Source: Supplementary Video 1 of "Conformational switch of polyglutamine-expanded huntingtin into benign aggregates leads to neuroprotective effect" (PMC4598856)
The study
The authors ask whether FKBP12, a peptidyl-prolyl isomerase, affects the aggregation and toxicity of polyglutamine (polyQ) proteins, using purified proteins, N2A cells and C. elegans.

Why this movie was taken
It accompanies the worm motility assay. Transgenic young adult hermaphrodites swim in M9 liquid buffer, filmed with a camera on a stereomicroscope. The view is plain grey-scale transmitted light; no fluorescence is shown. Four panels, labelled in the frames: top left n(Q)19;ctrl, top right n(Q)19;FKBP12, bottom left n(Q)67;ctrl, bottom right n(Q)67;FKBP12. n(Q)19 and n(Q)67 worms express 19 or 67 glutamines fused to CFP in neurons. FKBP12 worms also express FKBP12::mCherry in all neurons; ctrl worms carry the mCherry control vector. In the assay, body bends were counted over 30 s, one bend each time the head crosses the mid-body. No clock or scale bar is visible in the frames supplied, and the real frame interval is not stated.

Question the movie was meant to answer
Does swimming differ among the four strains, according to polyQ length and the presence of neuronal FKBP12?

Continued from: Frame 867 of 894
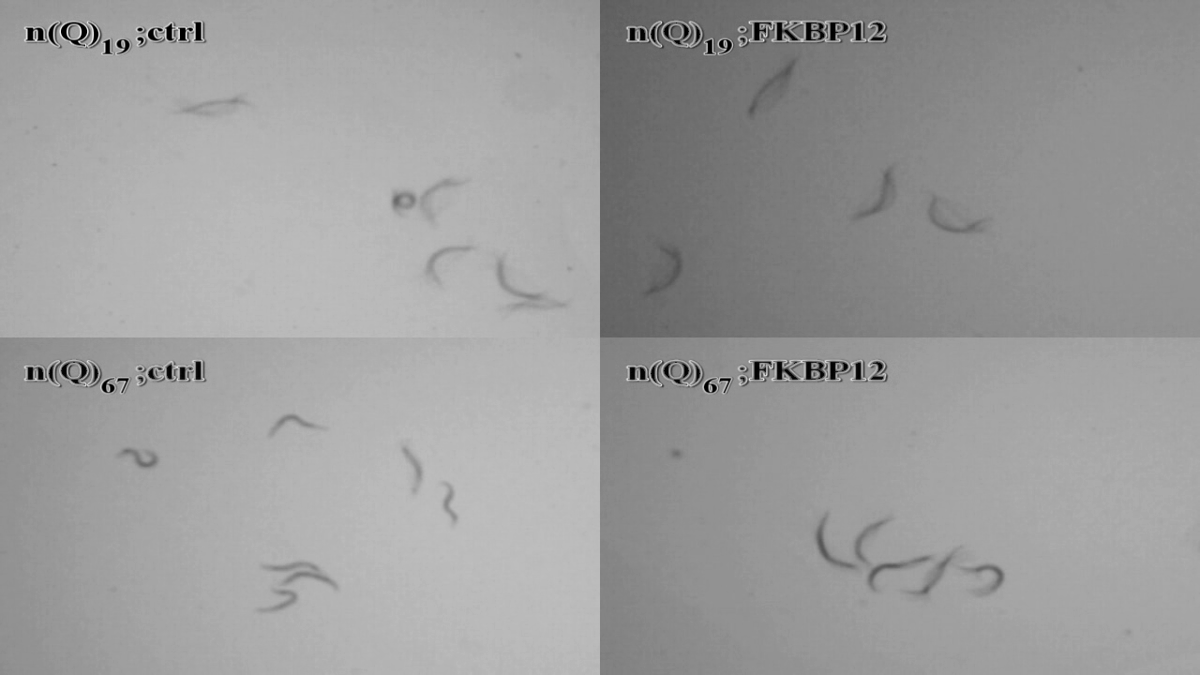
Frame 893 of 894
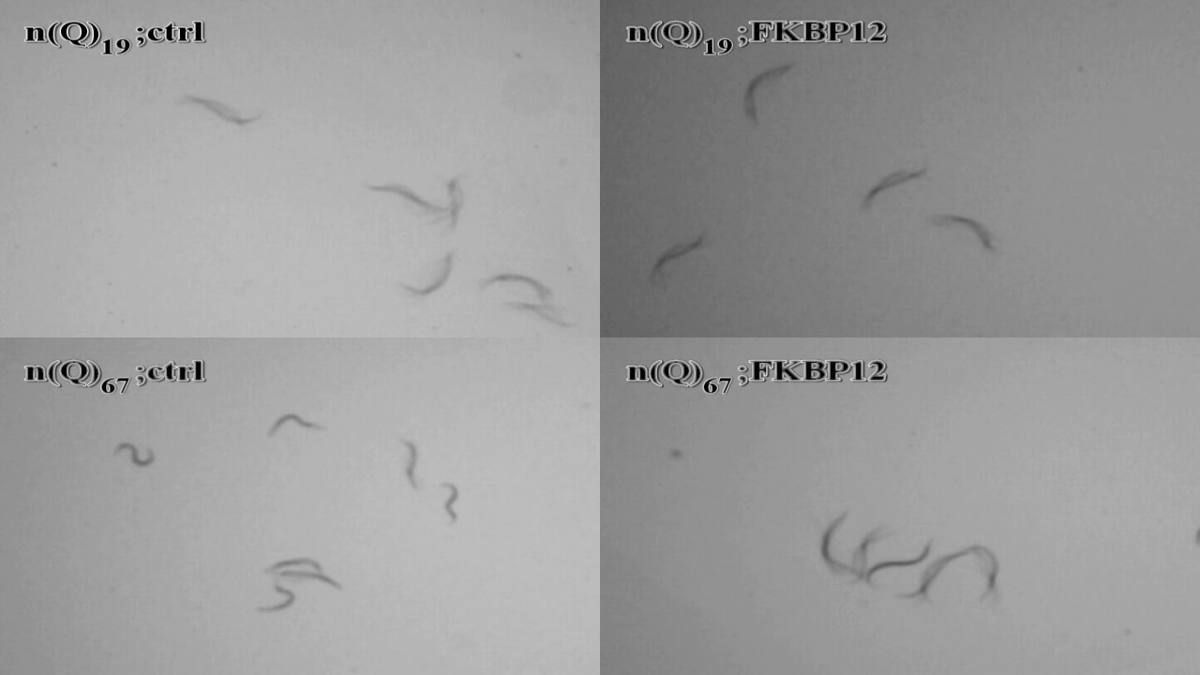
The motor circuit of the ringed Q19 control releases its coil and resumes bending: the ring holds through the first nine frames or so, opens into a U within about eight more, then extends into a shallow wave. This supports a transient behavioural coil.

Freely visible Q19 worms, with or without FKBP12, pass through C, sigmoid and opposite C and return after about 13–17 frames. The leftmost Q67;FKBP12 worm and its neighbour each cross over and return in about 22, so the two-thirds estimate again fits, at least for these swimmers. The hooked worm of the lower pair opens into a broad arch.

The mid-panel Q67 control crosses quickly, holds the new bend for about eight frames, then relaxes into a shallow sigmoid. Its neighbour keeps an S and the upper hook barely changes. Neuronal FKBP12 therefore accompanies stronger, still uneven alternation in Q67 worms, probably through better-preserved neuronal output; whether aggregation falls cannot be seen here.

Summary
Swimming worms alternate dorsal and ventral muscle contraction under motor-neuron control, and the four strains differ in how fast and how reliably they alternate. Times are movie frames, because the real interval is unknown. Q19 worms, with or without FKBP12, return to the same bend about every 14–18 frames, apart from occasional coils and one slower worm near 20. Most Q67;FKBP12 worms also cycle steadily, each at its own pace: about 20–24 for the leftmost, 24–28 for the upper and 30 for the lone worm, with the lower pair slower. They coil or stall temporarily (about 247, 391, 607–640, 757–830). Q67 controls differ more between animals. The upper hook never changes side in 893 frames, only opening to about half its angle, and a tight coil lasts until about 630. The right-hand worm crosses over only a handful of times. The mid-panel worm keeps a slow rhythm of about 38 frames at first (1–150), holds one bend for about 90 frames, then alternates in bouts to the end. Q67 thus slows and interrupts the rhythm without abolishing it. The weak step is probably neuronal triggering or propagation of the switch; neither neuronal activity nor aggregates are visible.

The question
Yes, swimming differs, but the movie answers only partly. Q67 controls alternate far less than Q19 worms, and neuronal FKBP12 accompanies substantial, incomplete improvement in Q67 worms. In Q19 worms it makes no obvious difference. Frames 1, 309, 547, 707 and 893 show the persistent Q67 control hook, while the intervals ending at 251, 363, 673 and 893 best show FKBP12 worms reversing. Steady Q67;FKBP12 swimmers run at about half to four-fifths of the Q19 pace, and Q19 strokes are followed without gaps, so this ratio is not a sampling effect. It does assume that all panels were filmed and played at equal speed. With few animals and no clock, frames cannot be converted into the assay's bends per 30 s. Reduced aggregation and the need for isomerase activity remain untested here.

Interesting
1. The swimming Q67 control is slow, shallow at first and lopsided, often S-shaped rather than C-shaped. Worms lacking GABA transmission also swim at lower frequency, with smaller amplitude, shorter wavelength and less symmetric alternation (PMC7986531). Q67 might therefore weaken cross-inhibition, although poor excitation or failed proprioceptive propagation could look alike. I am fairly sure of the pattern but unsure of the cause. Calcium imaging of motor neurons and muscle, with optogenetic stimulation of each motor-neuron class, could separate these.

2. Long coils come and go in Q67;FKBP12 worms and in a Q19 control (843–880; shorter ones at 17–41 and 77–97). They may be behavioural turns rather than polyQ damage, though Q67 might prolong them. Wild-type worms in liquid also alternate swimming with quiescent bouts lasting minutes (PMC2834598), so the still Q67 hook could be resting. I am confident the coils are reversible, but their cause is uncertain. Long, timed recordings with a touch stimulus, including non-transgenic worms, would test this.

3. Q67 controls look about a quarter shorter than worms of the other three strains. Neuronal polyQ might slow feeding or growth, and FKBP12 might spare it; alternatively, both sides could be contracted together, since GABA-deficient worms sometimes shrink without stimulation (PMC7986531). Confidence is low, because magnification or age could differ. Measure length and pharyngeal pumping in age-synchronised worms at calibrated scale, before and after muscle relaxation.

